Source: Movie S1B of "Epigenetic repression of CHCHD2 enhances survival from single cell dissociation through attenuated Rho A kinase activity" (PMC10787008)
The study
The authors examine how CHCHD2 expression relates to long-term culture of human embryonic stem cells (hESCs), and use CRISPR/Cas9 to delete exon 3 of CHCHD2 in early-passage H9 hESCs to test what the protein does when cells are stressed.

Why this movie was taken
Wild-type and CHCHD2-knockout hESCs were filmed live after adding YM155, a small molecule known to be toxic to undifferentiated pluripotent stem cells (10 nM in the matching figure). By file order this should be the knockout; the files carry no labels, so the wild-type counterpart cannot be fully excluded. Transmitted-light greyscale imaging, single field, no fluorescent markers; the textured patches are hESC colonies grown without feeder cells. Neither frame interval, total duration nor scale is given for the movie, and no clock is printed.

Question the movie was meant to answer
How do the colonies and their cells look and behave over time in YM155, for comparison between knockout and wild type?

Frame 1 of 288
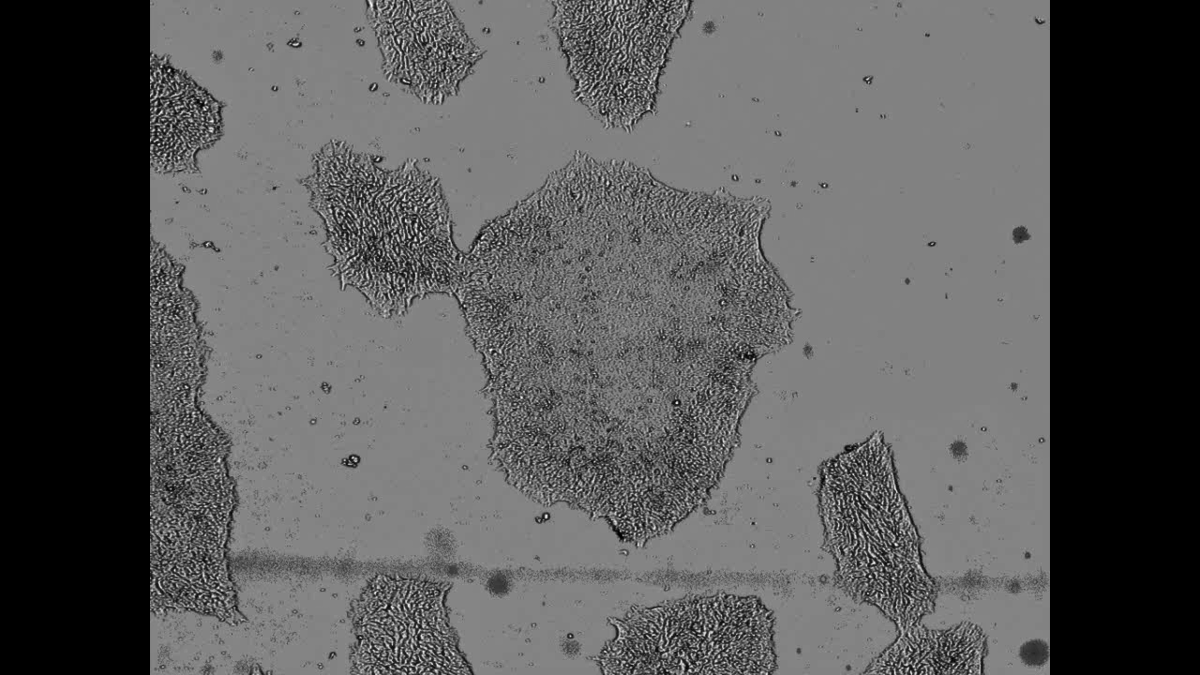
Human embryonic stem cells live as epithelial sheets: E-cadherin junctions hold neighbours together, integrins anchor them to the coated dish, and actomyosin tension along the rim balances spreading at the edge. Known from other work, these cells sit close to the threshold for mitochondrial apoptosis (PMC6712821). YM155 was developed to lower survivin, but in pluripotent cells p53 rises and cells die before survivin falls much, so DNA damage is the likelier trigger (PMC6532689). CHCHD2 resides mainly between the mitochondrial membranes, where it supports respiration and, with Bcl-xL, restrains Bax (PMC7849849). The experiment therefore asks whether cells lacking it, probably those filmed here, meet YM155 differently from wild type.

At the start the colonies are intact and firmly attached. Their cells form continuous sheets with no gaps, and short pointed protrusions grip the substrate between concave, apparently tensioned stretches of margin. The large colony has a finer-textured interior than its rim, probably because its central cells are more tightly packed, while the smaller colonies have coarser, elongated relief, suggesting more spread cells. Narrow cell bridges join some neighbours, so colonies are either merging or pulling apart; one frame cannot say which. Only scattered small round bodies lie between them, probably loose cells or debris, so there is no sign yet of widespread death.

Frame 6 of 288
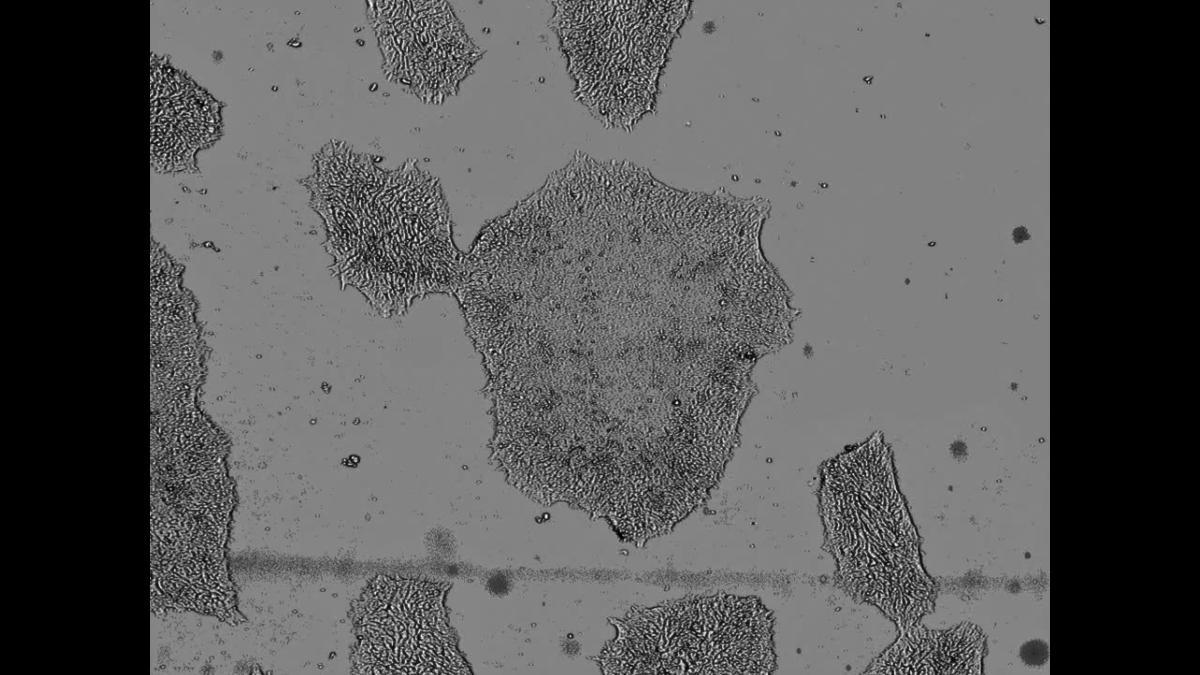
The colonies did not visibly change over these frames. Their cells keep the same margins, pointed protrusions and bridges, no cell rounds up or leaves a sheet, and even the loose bodies between colonies stay put. Adhesion and cell-cell junctions are therefore intact so far, with no visible sign of YM155 toxicity.

This stillness says nothing about resistance to the drug. Living hESC margins normally ruffle and shift within minutes, so such complete stasis means that one exposure is being repeated across these movie frames, with no real time passing. DNA damage, p53 signalling and any Bax activation would also come before rounding and blebbing, and transmitted light cannot show them, so cells that look healthy here could already be under stress. Whether the bridged colonies are merging or separating remains open.

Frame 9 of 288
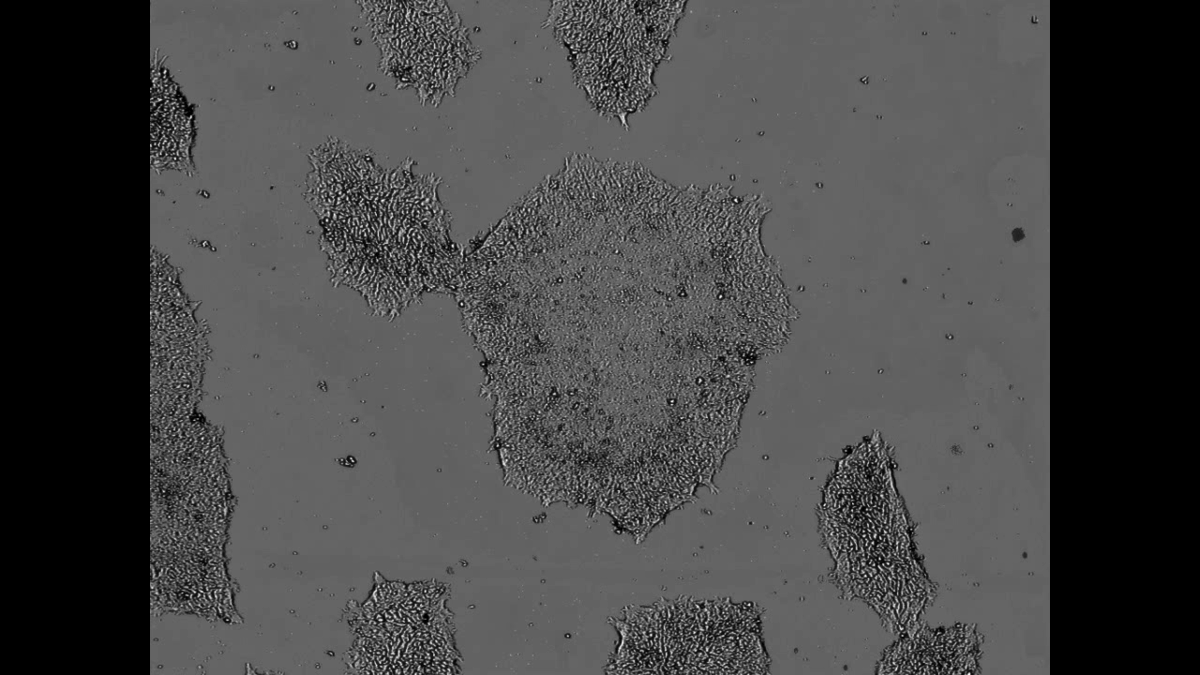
The colonies are beginning to contract, and some of their cells are rounding up. The small colony at the field's edge has lost a clear strip of its free margin, the neighbouring small colonies have narrowed slightly, and spiky tips remain along several margins, probably retraction fibres left where adhesions held while the cell body pulled back. Small round bodies now dot the colony rims and the large sheet, and the elongated relief of the smaller colonies has turned granular, although altered image contrast may exaggerate this.

Rising actomyosin contractility with weakening substrate adhesion would explain this. Early YM155-induced apoptosis is a likely cause, but medium disturbance could also make colonies contract, and some round cells may be in mitosis. The sheets and bridges still hold, so damage remains limited.

The change came in one step with stillness on either side, supporting the earlier suspicion that single exposures are repeated; its real speed is unknown.

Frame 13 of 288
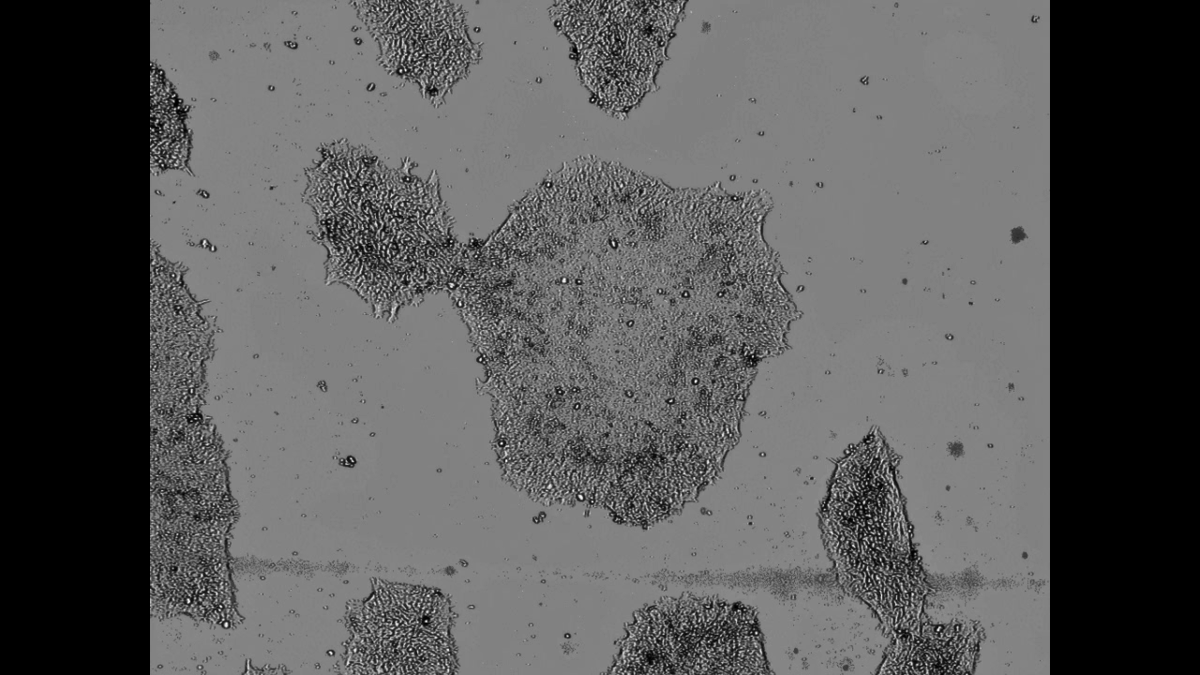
The colonies are remodelling their edges, letting go at projecting points while holding or spreading elsewhere. The large colony has pulled in its pointed lower tip and a nearby forked protrusion, leaving a blunt, rounded end. One upper colony has lost its spike, and a lower colony has rounded off its corners. Other stretches of the large colony's margin have stayed put or edged slightly outward, as has its bridged neighbour, and both bridges still hold.

Pointed tips probably carry high traction on few adhesions, so actomyosin tension along the rim can pull them in when integrin attachments turn over or weaken. Because other margins advance, the earlier note's contraction is better read as uneven edge movement than as colony-wide collapse.

Bright-rimmed round cells stand out within the large sheet, but mitotic and early apoptotic cells cannot be separated here, and changed contrast makes counts unreliable. The continuous sheets argue against mass death so far; whether YM155 is weakening adhesion remains open.

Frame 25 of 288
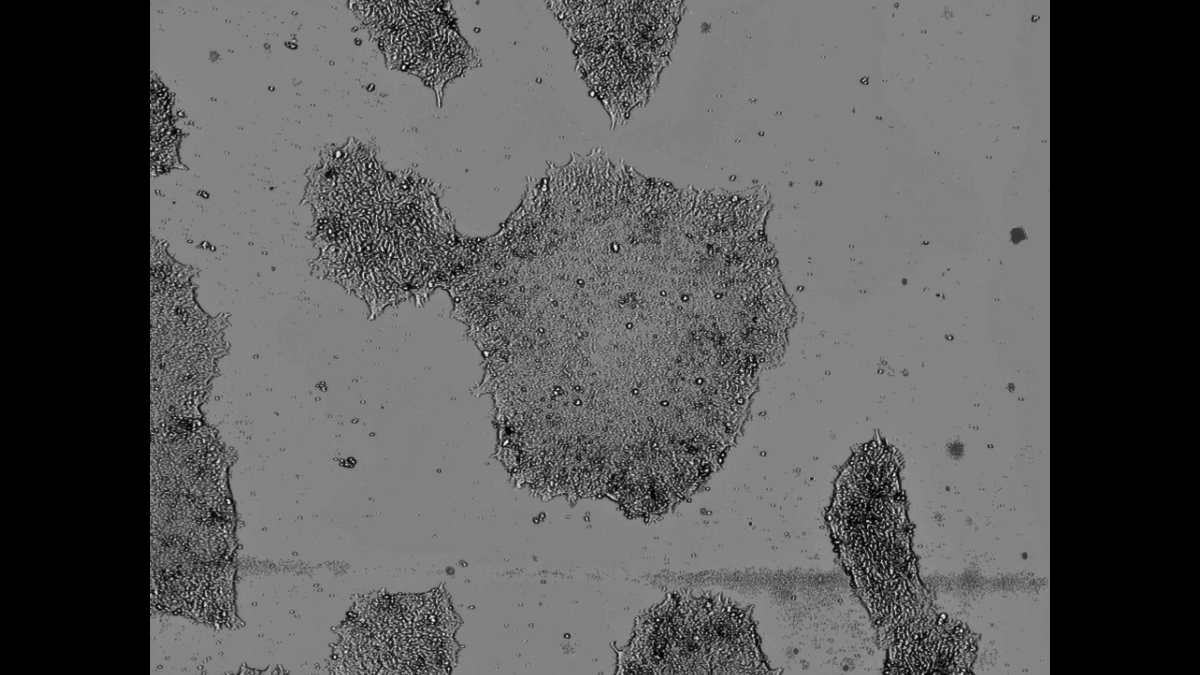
The colonies keep rebuilding their margins rather than failing. Pointed ends that had been pulled in have re-formed: both upper colonies again end in fine tips, so the earlier loss of pointed tips was reversible turnover and not lasting detachment. Elsewhere gain and loss run side by side. A small lower colony has spread sideways and the large side colony has pushed out a new lobe next to a retracted stretch, while the tall lower colony has narrowed behind a thin spike, probably a point that stayed anchored.

The bridges favour merging so far. The lower neck has widened, and the sharp notch above the upper bridge has become a smooth arc, probably drawn taut by a shared actomyosin cable between anchored points. Both need intact junctions.

Several bright round bodies in the large sheet kept their places while margins moved, so they may be dead cells or debris on top rather than mitoses, though the unknown interval leaves this open. The sheets remain continuous, with no visible wave of YM155 killing yet.

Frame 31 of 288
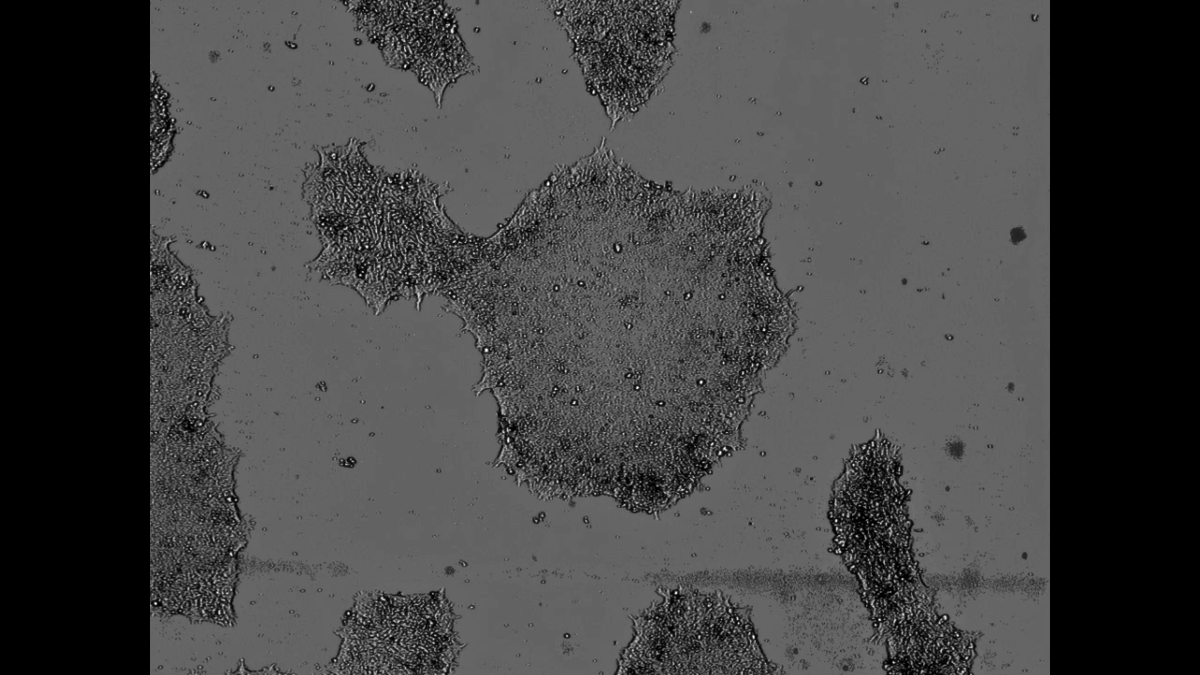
The large colony is reaching toward the colony above it. Cells at its upper margin have drawn out into a fine point facing that colony's persistent tip, leaving only a narrow gap with no visible contact. The shoulder beside the point has straightened into a smooth slope, probably because traction at the new tip stretches the contractile rim. The two tips may be meeting by chance; one approach does not show that the cells sense each other.

The junction between the large colony and its bridged neighbour supports merging further: cells have filled much of the sharp notch on its underside, broadening the neck. Elsewhere the bridged colony's margin forms deeper arcs between anchored points, and the edge colony has lost its lower corner spike, so retraction continues locally.

Many round bodies in the large sheet persist and shift only slightly, while loose ones outside stay fixed. They are probably attached to cells and carried along, which favours adherent dead cells over free debris. Adhesion and junctions still work, with no visible mass death in YM155.

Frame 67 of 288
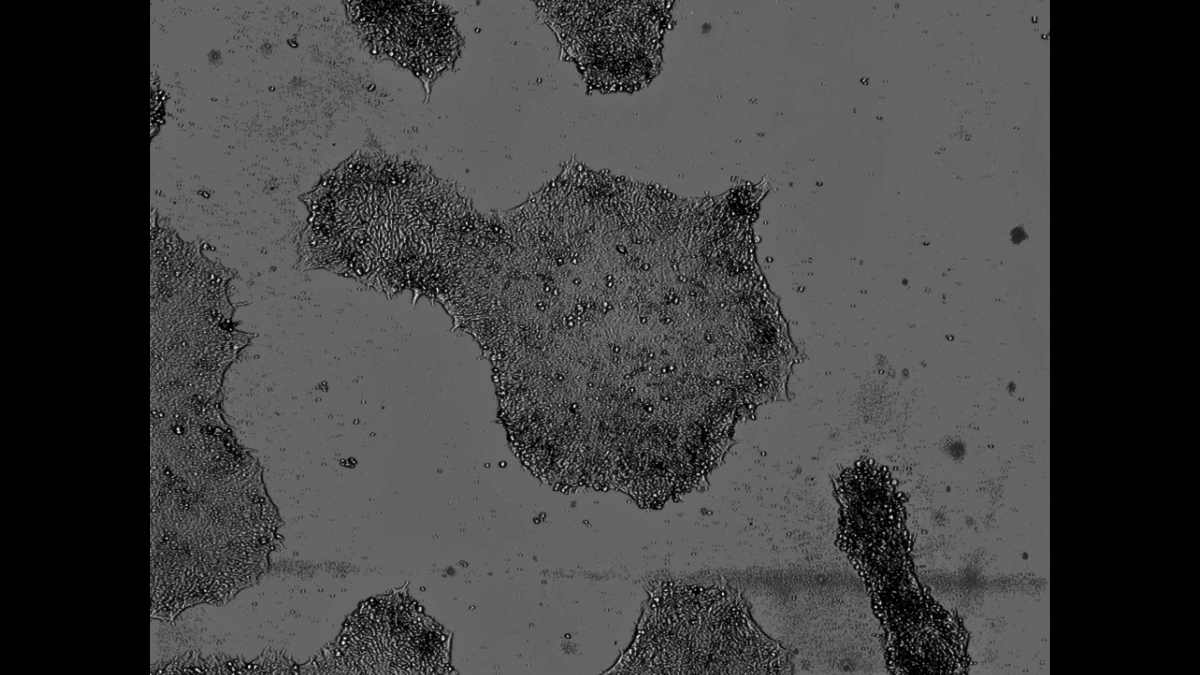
The two bridged colonies have fused more fully. Their narrow neck is now a broad band of cells, with the upper notch nearly filled and the lower margin drawn into one long arc, so merging, left open at first, is now well supported. This needs working junctions and probably a contractile cable shared along the rim. The approach to the upper colony failed, however: the large colony's point lengthened, then withdrew, while the upper colony pulled in its tip and became blunt, leaving a wider gap.

Colonies are diverging. The side colony keeps spreading through its lower lobe, but the tall lower colony has shortened, narrowed and darkened, with rounded cells beading its edge. Its cells are probably piling up as contractility outweighs adhesion, through YM155 stress or ordinary compaction.

More round bodies now stud the large sheet, including its formerly smoother centre. Gradual cell death is plausible, though mitoses may contribute, and the surrounding sheet remains continuous.

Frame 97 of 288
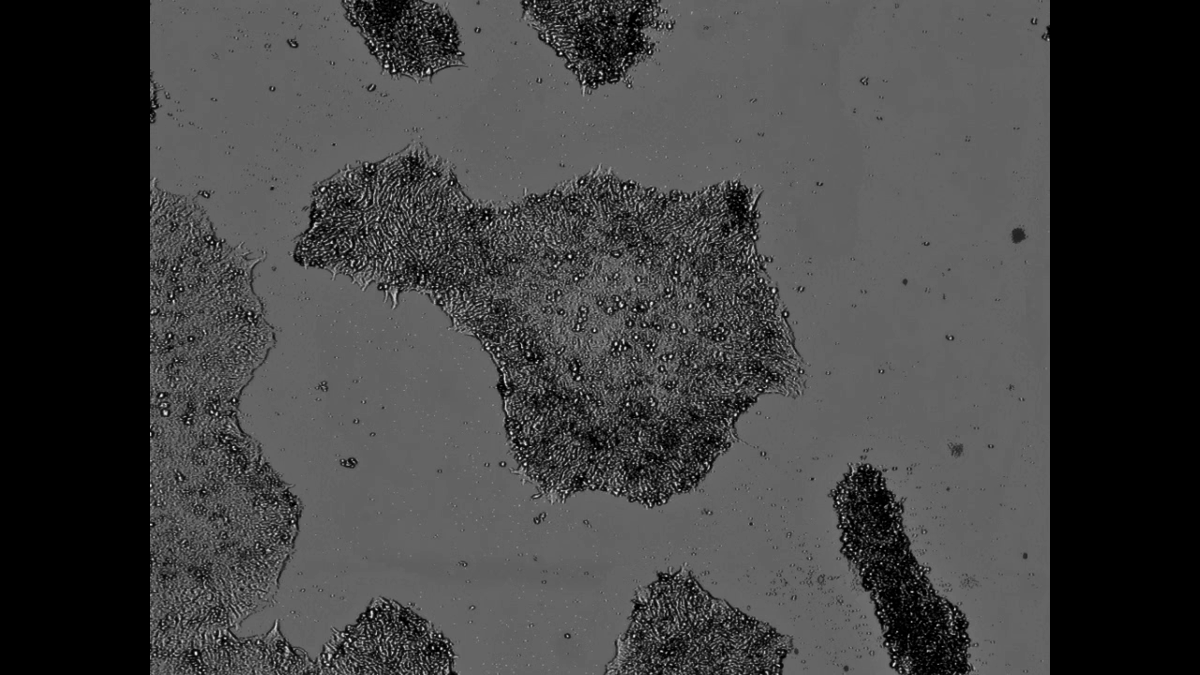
The colonies are diverging further: one large sheet keeps spreading while small colonies compact. The side colony has steadily advanced along most of its free margin, and its lower edge has crossed the gap to the colony below. Protrusions from the two sides met first and cells filled in behind them, so their textures now run together except at a narrow cleft left open at the outer end. These cells still build new adhesions, and probably new junctions, in YM155.

The tall lower colony has become darker and more densely beaded with rounded cells without shortening much further. One upper colony is following, its side margin breaking into loose round cells. Probably its rim cells are losing adhesion and dying, although piling up would also darken it. Small colonies may be more vulnerable because more of their cells sit at an edge, but this is a guess.

The large colony keeps nearly the same outline and its fused neck. Round bodies are more numerous and grouped over its smoother centre, while the surrounding cells have coarser relief. That fits gradual death and extrusion onto a sheet that closes behind the lost cells; mitoses may still contribute.

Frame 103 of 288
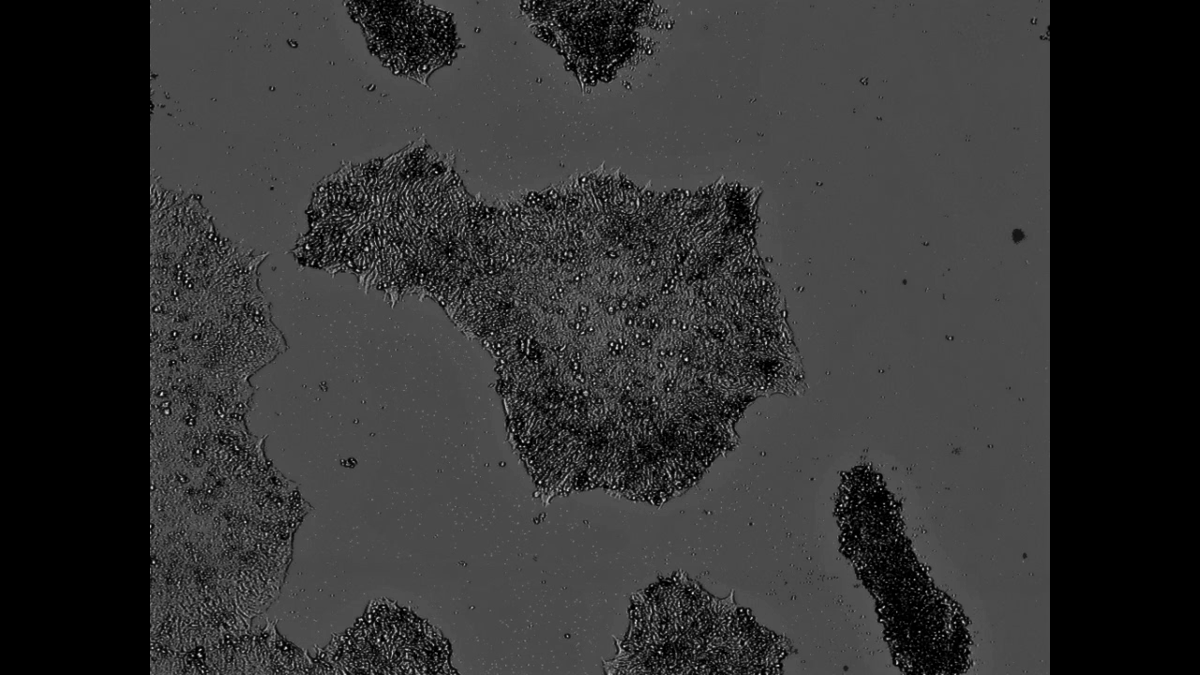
The side colony is still spreading in YM155, while the smaller upper colonies move further toward compaction. The side colony's cells have pushed most of its margin outward and partly filled its concave stretch, where a smooth arc has broken into shorter arcs between new pointed tips. The tips probably mark fresh adhesions, with contractile rim drawn between them. The bridged colony has extended a small protrusion from its near corner toward the side colony's upper point, narrowing the gap without visible contact.

One upper colony has lost most of its spikes and flattened fringe, keeping a single anchored tip, and rounded cells now bead its margin. The small colony at the field's edge has left only scattered bodies in view. Weakening adhesion under drug stress would explain both, although ordinary compaction is possible and the darker exposure exaggerates the darkening.

The large colony has barely changed. Its round bodies persist without a clear rise, so death there remains gradual at most.

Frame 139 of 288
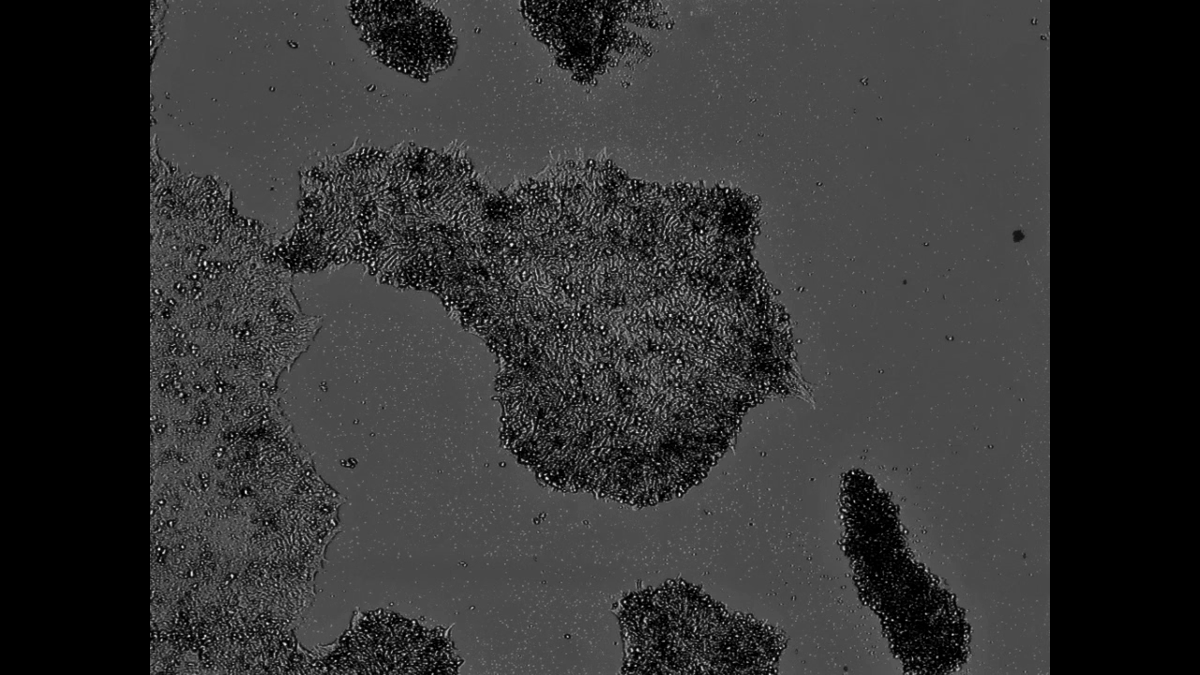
The side colony and the bridged colony have now joined, so their cells can still migrate and attach to neighbours in YM155. A fine process from each closed the gap first, and cells then filled in behind it, turning the thin strand into a short, thick neck. The neck held while the side colony kept spreading below it, suggesting that new cadherin junctions bear load, although junction proteins are not visible here.

The large colony is now changing too. Its lower corner has let go and rounded off, and beaded, rounded cells have replaced much of its spiky lower rim, while the opposite corner stays anchored by a lengthening fan of processes. Rim adhesion is probably weakening against actomyosin tension, so the compaction seen in small colonies is not limited to them. The lower middle colony has also lost its fringe, and one upper colony its last tip. Death or ordinary crowding could contribute, but the main sheets remain continuous.

At the field's edge, the last bodies of the edge colony dwindled and a spiky, spreading margin then entered just above that site. Whether it is the same colony expanding back or a neighbour from out of view cannot be told.

